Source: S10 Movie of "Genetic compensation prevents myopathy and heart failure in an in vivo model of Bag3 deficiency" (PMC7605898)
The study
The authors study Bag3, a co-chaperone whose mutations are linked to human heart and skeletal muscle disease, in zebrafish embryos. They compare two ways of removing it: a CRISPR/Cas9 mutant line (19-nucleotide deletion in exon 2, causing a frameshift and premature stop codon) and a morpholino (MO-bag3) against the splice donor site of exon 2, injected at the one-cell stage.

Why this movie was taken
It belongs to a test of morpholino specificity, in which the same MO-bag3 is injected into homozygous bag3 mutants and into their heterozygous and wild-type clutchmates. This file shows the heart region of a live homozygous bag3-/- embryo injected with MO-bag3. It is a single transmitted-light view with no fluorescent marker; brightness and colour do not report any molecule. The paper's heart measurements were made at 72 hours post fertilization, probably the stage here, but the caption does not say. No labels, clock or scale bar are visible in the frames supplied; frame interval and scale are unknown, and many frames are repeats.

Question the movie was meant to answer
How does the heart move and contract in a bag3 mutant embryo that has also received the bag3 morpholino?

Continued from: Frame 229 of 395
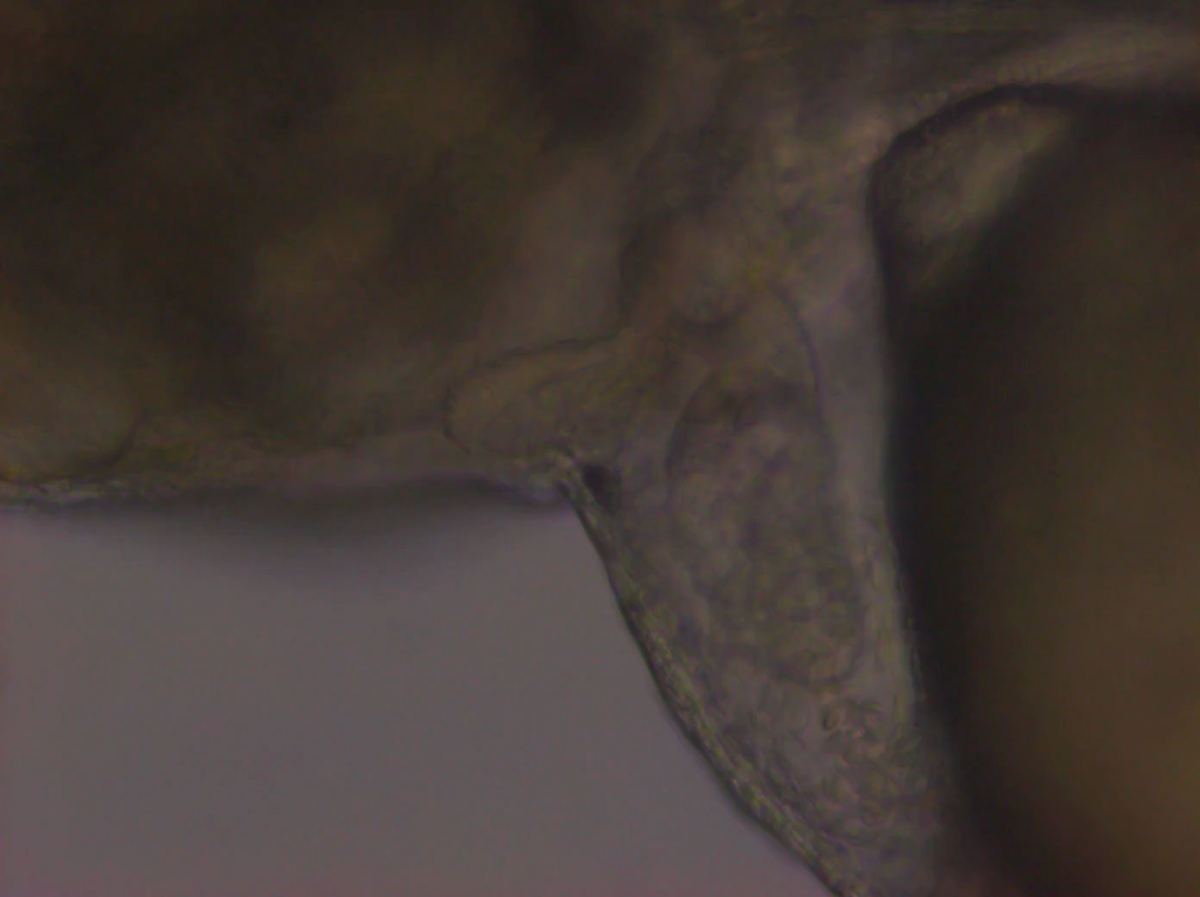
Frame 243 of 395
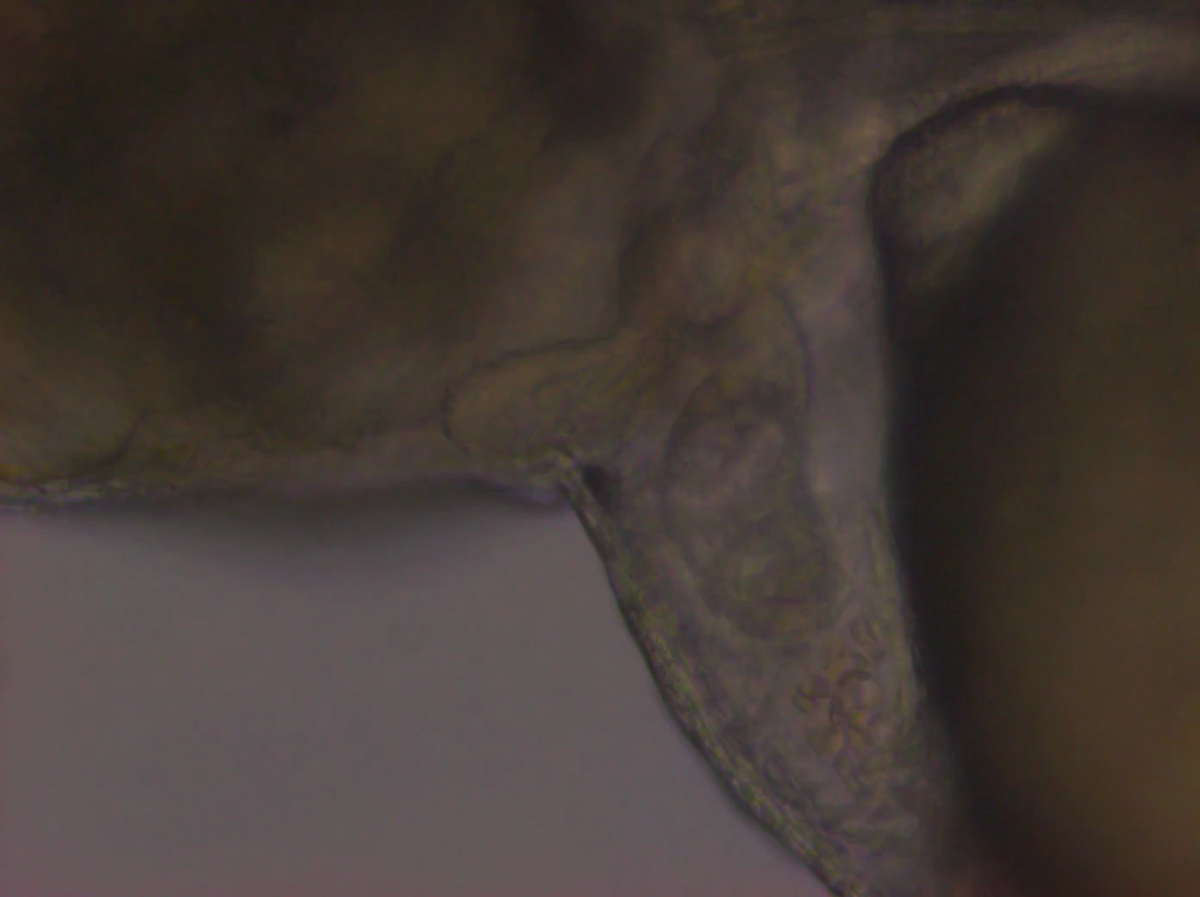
The ventricle carries the new systole through its ventral part while the relaxed atrium keeps filling, which confirms the contraction I called probable at the last note. In two steps, the ventral end lifts from its lowest position and rounds into a darker cap, and the lower yolk-facing wall pulls in, reopening pericardial space. The jaw-side part had already narrowed, so this is the third beat in which the ventral end retracts late.

A short reddish streak now crosses the ventral cap, while a pale oval stands out in the jaw-side part. The oval is probably lumen with few red cells; the streak may be blood caught in a narrowing lumen or near the atrioventricular canal, though it could also be a fold of wall.

Beyond the cap, a few red cells become a cluster of about a dozen, which then spreads toward the retreating ventricle. Venous inflow into the enlarging atrium probably supplies most of them, but because they increase while the ventricle shortens, some backflow remains possible.

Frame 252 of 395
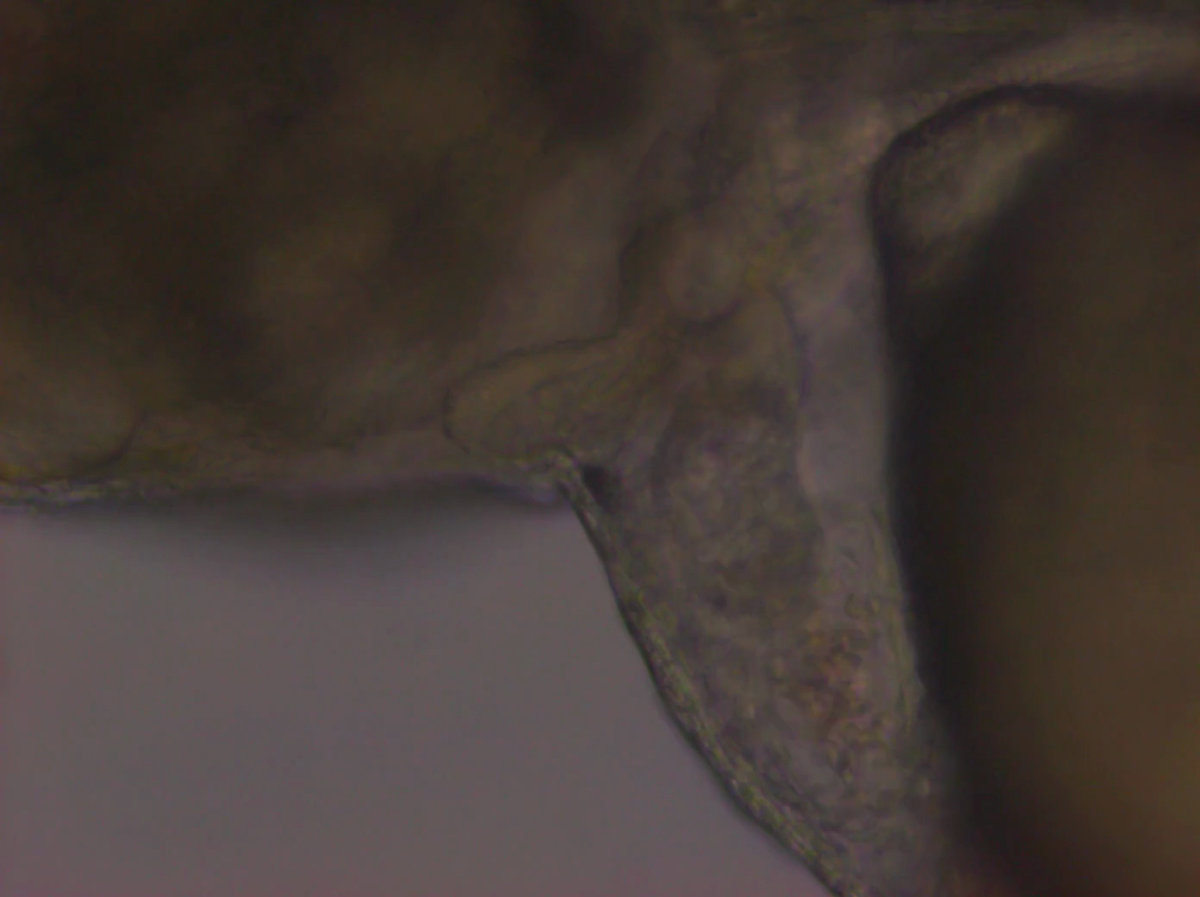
The ventricle reaches the late, small part of this systole while the atrium distends further. In one modest step the ventral cap lifts a little toward the jaw and its lower yolk-facing wall draws in. The pale oval in the jaw-side part loses its sharp outline and becomes granular, so the lumen there is probably closing between thickened walls, although a shift in focus could blur it too.

The reddish streak across the cap also disappears. A fainter streak lay in a similar place during mid-systole of earlier beats, so it is probably a recurring feature, such as the narrowing lumen near the atrioventricular canal or a fold of wall that passes through focus, rather than blood trapped by chance.

The atrial red cells pack into a denser cluster, and one or two now lie higher, beside the ventricle near the yolk. The atrium is probably expanding into the space the ventricle gives up, as in earlier beats. Dense cells remain and the ventricle shows no refilling, so atrial contraction has not visibly begun. The last frames look repeated.

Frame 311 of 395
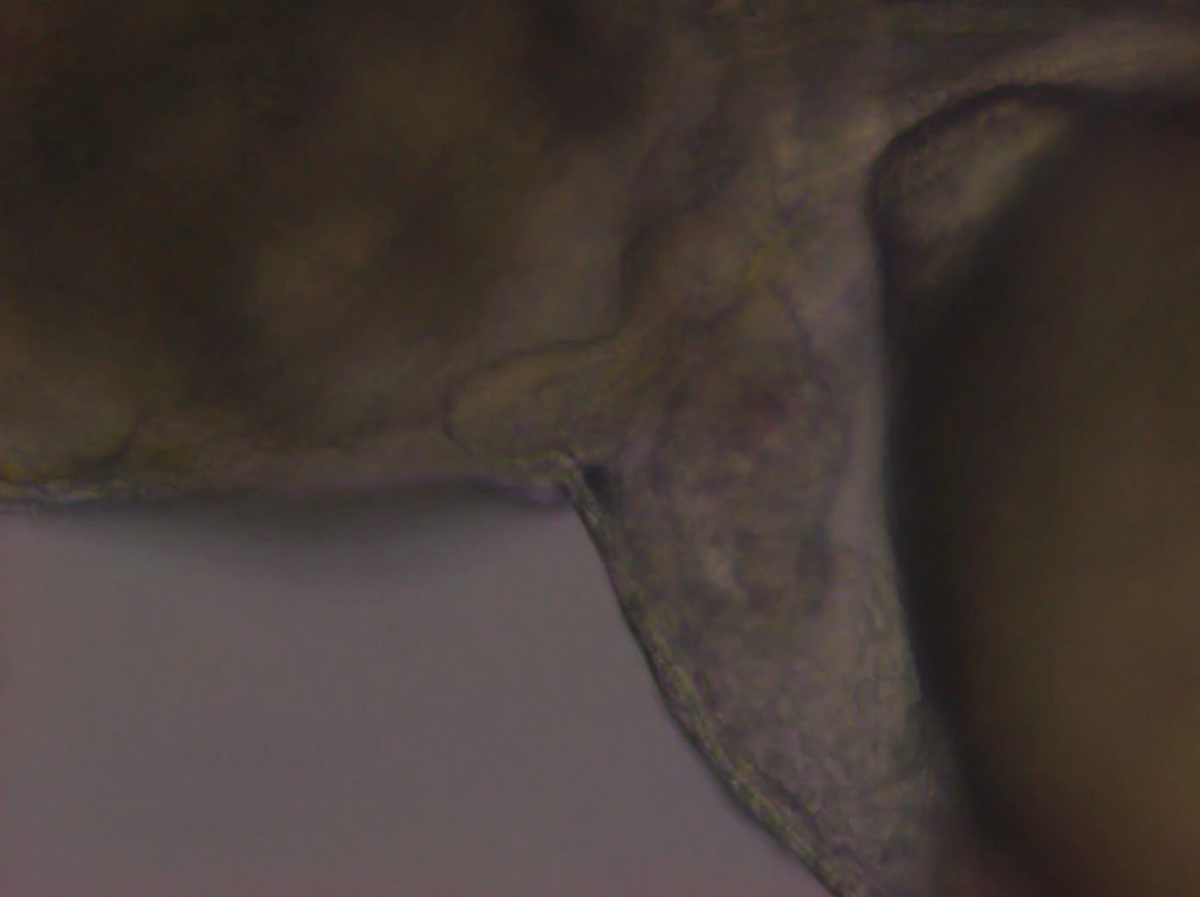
The heart completes a whole beat and begins refilling again, returning to almost the same state at the same phase. The atrium empties while the jaw-side ventricle fills above a still-rounded ventral cap, which lengthens only afterwards. This repeats the staggered filling, so the pattern is probably a stable feature of how this ventricle relaxes or tilts, though not necessarily a mutant effect.

Red cells then reappear mostly at the venous end beside the yolk, with a few nearer the long ventricle, and build into a column advancing toward the cap. That order is the best evidence yet that venous return supplies most of the atrial blood, although a small leak through the atrioventricular canal could add cells. The ventral end again retracts late, pulling the junction up as the atrium broadens, before the cells vanish abruptly.

A pale oblique streak in the ventral cap appears early in both fillings, probably lumen opening near the atrioventricular canal. Rhythm order and pericardial outline show no visible deterioration.

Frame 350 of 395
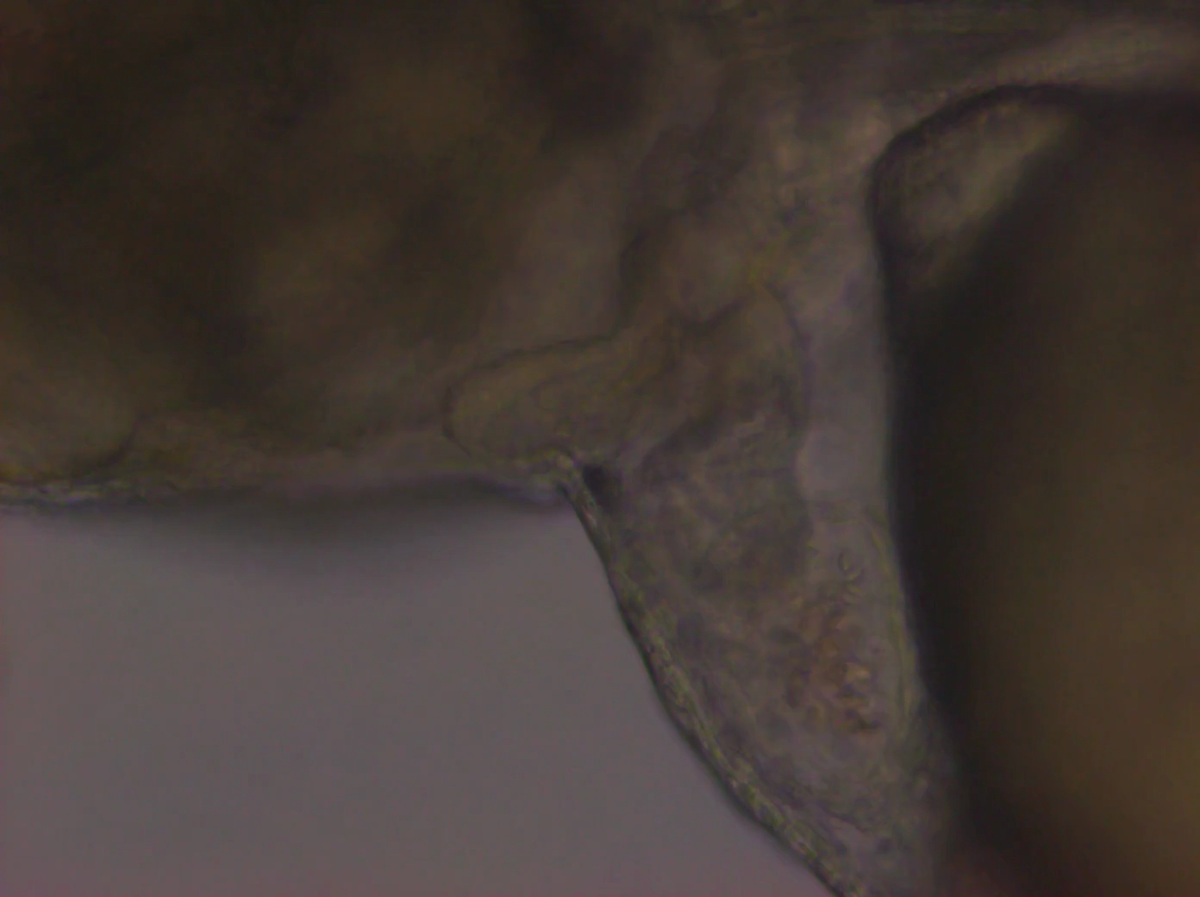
The ventricle finishes filling and then runs through a whole systole, while the relaxed atrium fills to near its fullest. The jaw-side blood patch deepens first, and then the ventral end lengthens toward the venous side, completing the staggered filling already under way.

Red cells next appear near the atrium's venous end while the ventricle is still long, again favouring venous inflow over leakage. As the yolk-facing wall draws in, the remaining ventricular blood shrinks to a narrow band near the jaw and then fades, which fits emptying toward an outflow tract there. The ventral end has already begun to lift while that band persists, so its late retraction is not a strict rule.

The ventricle ends as a short, nearly bloodless chamber. The atrial cells pack densely, then shift toward it as the venous end clears. The atrial wall stays bowed, so the rising junction is probably still enlarging the atrium. The double-treated heart keeps an ordered beat, but this view alone cannot show whether its output is normal.

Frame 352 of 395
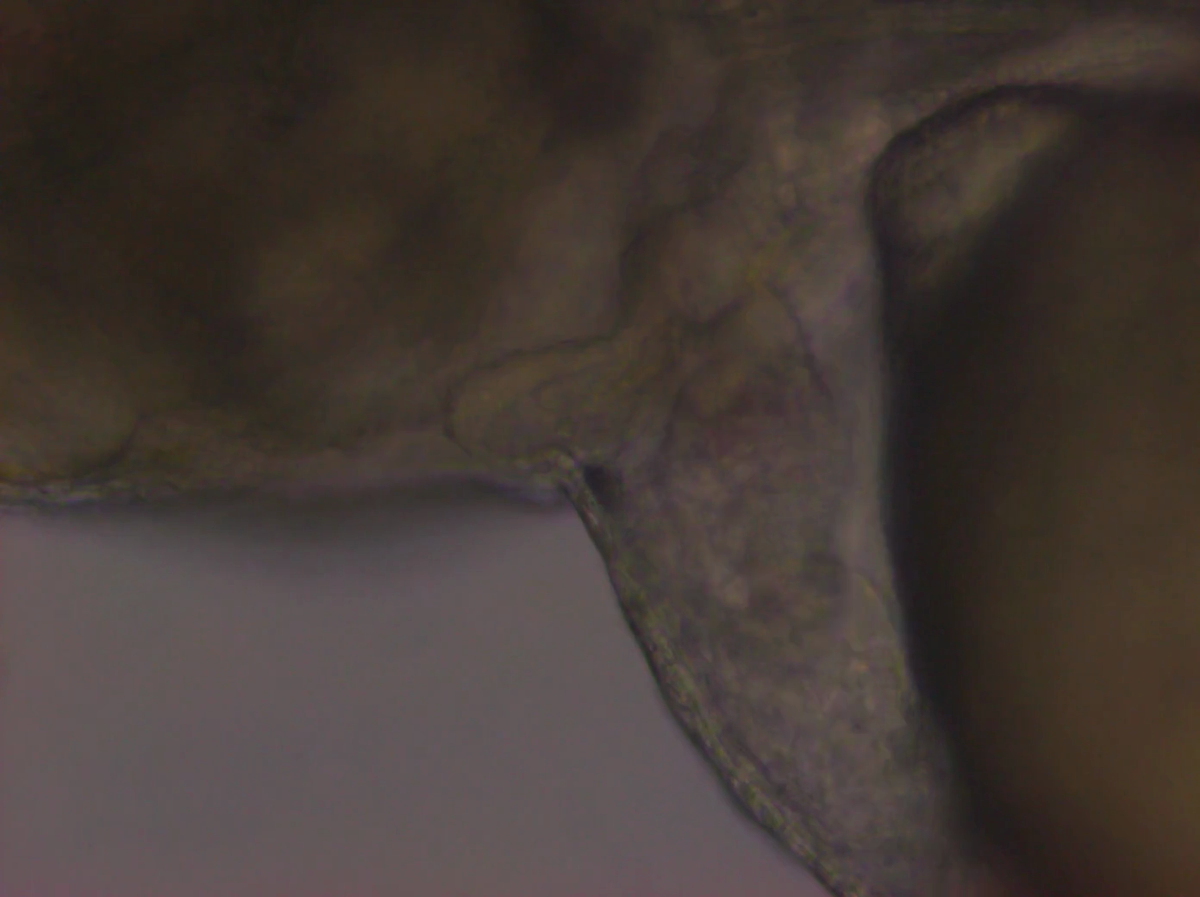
The distended atrium contracts and empties into the relaxing ventricle. Almost the whole red-cell cluster is gone within this one step, while the ventricle's jaw-side part widens toward the yolk, takes on a diffuse blood tint and narrows the pericardial space. Loss on one side with gain on the other again favours forward flow through the atrioventricular canal, although some cells could have slipped back toward the veins. The ventricle's ventral end is still a rounded cap, only slightly lower than before, so the jaw-side part again leads filling, as in earlier beats.

The thin outline beside the yolk persists after the red cells have left, but its upper end has dropped toward the venous side. That movement with emptying fits atrial wall near the atrioventricular junction, while the part that stays in place may be wall that moves little or pericardial lining. The outline alone therefore cannot settle whether the late clearing of the venous end includes early atrial contraction.

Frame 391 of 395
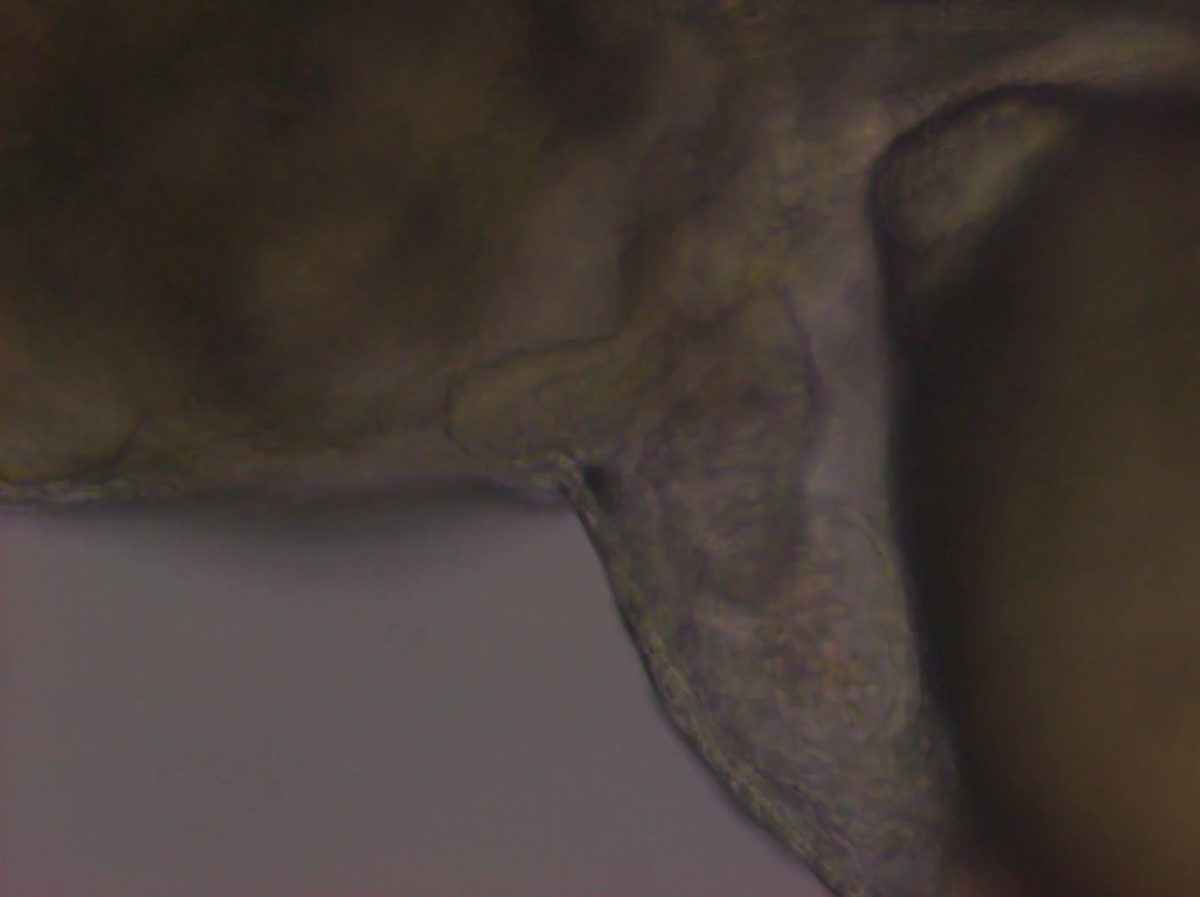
The heart completes filling and runs one more ventricular systole, ending with the ventricle small and the atrium broadened beneath it. The ventricle's ventral end first lengthens, again after the jaw-side part, and a few red cells appear beyond it while it is still long. As the yolk-facing wall draws in and the jaw-side blood tint fades, those cells multiply into a dense column. They then broaden beneath the retreating cap as the venous end clears.

The thin outline beside the yolk now arches over this cluster toward the ventricle, having been much flatter when the atrium was empty. Because it changes shape with filling, it is probably mostly atrial wall. The atrium has thus widened at its ventricular end, but fewer red cells are now visible than in the column just before. Cells may have gone out of focus in the broader chamber, or the atrium may already be contracting from its venous end, where contraction begins in other zebrafish embryos [PMC3473062].

Near the movie's end, this doubly treated heart still alternates its chambers in order, without obvious pericardial swelling. Morpholino specificity and contractile strength need the clutchmate comparison.

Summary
The embryonic heart works as two muscular chambers in series. The atrium collects venous blood near the yolk and fills the ventricle, which empties toward an outflow tract near the jaw. Neither the outflow tract nor the valve was resolved.

Ventricular contraction was under way by frame 21. The atrium emptied into the relaxing ventricle around frame 33, and the ventricle was near full at frame 46. Nine ventricular systoles recur about every 45 frames through frame 391. Repeated frames leave only about seven distinct images per beat, and the frame interval is unknown, so neither rate nor contraction speed can be measured.

In each systole (frames 83, 243, 391), the ventricle shortened and lost most visible blood while red cells gathered in the atrium. Those cells then vanished abruptly as the ventricle refilled (frames 177, 352). This regular alternation implies working pacemaking and ordered conduction. The pericardial outline stayed close to the heart, the ventricular wall swung about as far in the last beats as in the first, and no decline was visible.

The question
In this bag3-/- embryo injected with MO-bag3, both chambers contract and relax in ordered alternation. Frames 83 and 391 show a small, nearly bloodless ventricle with a blood-filled atrium; frame 177 shows the refilled ventricle after atrial emptying; frame 243 shows systole in progress. Gross contractile failure and severe oedema are not apparent.

The companion movies sharpen this. An uninjected bag3-/- embryo shows the same ordered filling and emptying, recurring about every 44 frames. A wild-type embryo given the same morpholino has a swollen pericardium and a thin, stretched heart with little visible blood, and its cycle lasts about 58 frames. Frame counts compare rates only if recording settings matched. The morpholino thus seems harmful to a wild-type heart but not obviously to a mutant one, which fits an effect that depends on intact bag3. A morpholino effect that vanishes in null mutants can also mean that the mutants compensate [PMC5648102], as an actin paralogue does in zebrafish actc1b mutants, which are unaffected by the matching morpholino [PMC5821405]; other bag3 mutant embryos likewise showed no evident defect [PMC6826022]. One embryo per group cannot prove this. This heart also carries far fewer visible red cells than the uninjected mutant's, which could reflect focus, stage or circulating blood. Milder weakness, absolute rate and ejected volume remain unresolved.

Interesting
1. The jaw-side ventricle usually reaches its widest one image before its lower, ventral part (clearest around frames 145, 229 and 352), and it also starts to narrow first. Regional differences in relaxation, blood shifting within the chamber, or atrial pull on the junction could cause this. I am fairly sure of the order but unsure of the cause, because rocking or tilt through focus could contribute. High-speed light-sheet imaging of labelled myocardium, with calcium imaging, in mutants and siblings would test it.

2. The ventricle's ventral end retracts toward the jaw as the atrium broadens beneath it (frames 83 and 391). Ventricular shortening may thus help draw venous blood into the atrium. I am fairly sure of the coupled movement, less of suction: the venous end clears at the same moment, and visible red cells often decrease, so atrial contraction may already be starting there. Tracking the atrioventricular junction, chamber volumes and venous flow together would test it.

3. Red cells reappear on the atrial side while the ventricle is still long (frames 104, 189 and 311). This favours venous return, but slight valve leakage remains possible. My confidence in venous inflow is moderate. High-speed tracking of labelled red cells, with the valve in view, would separate the two.

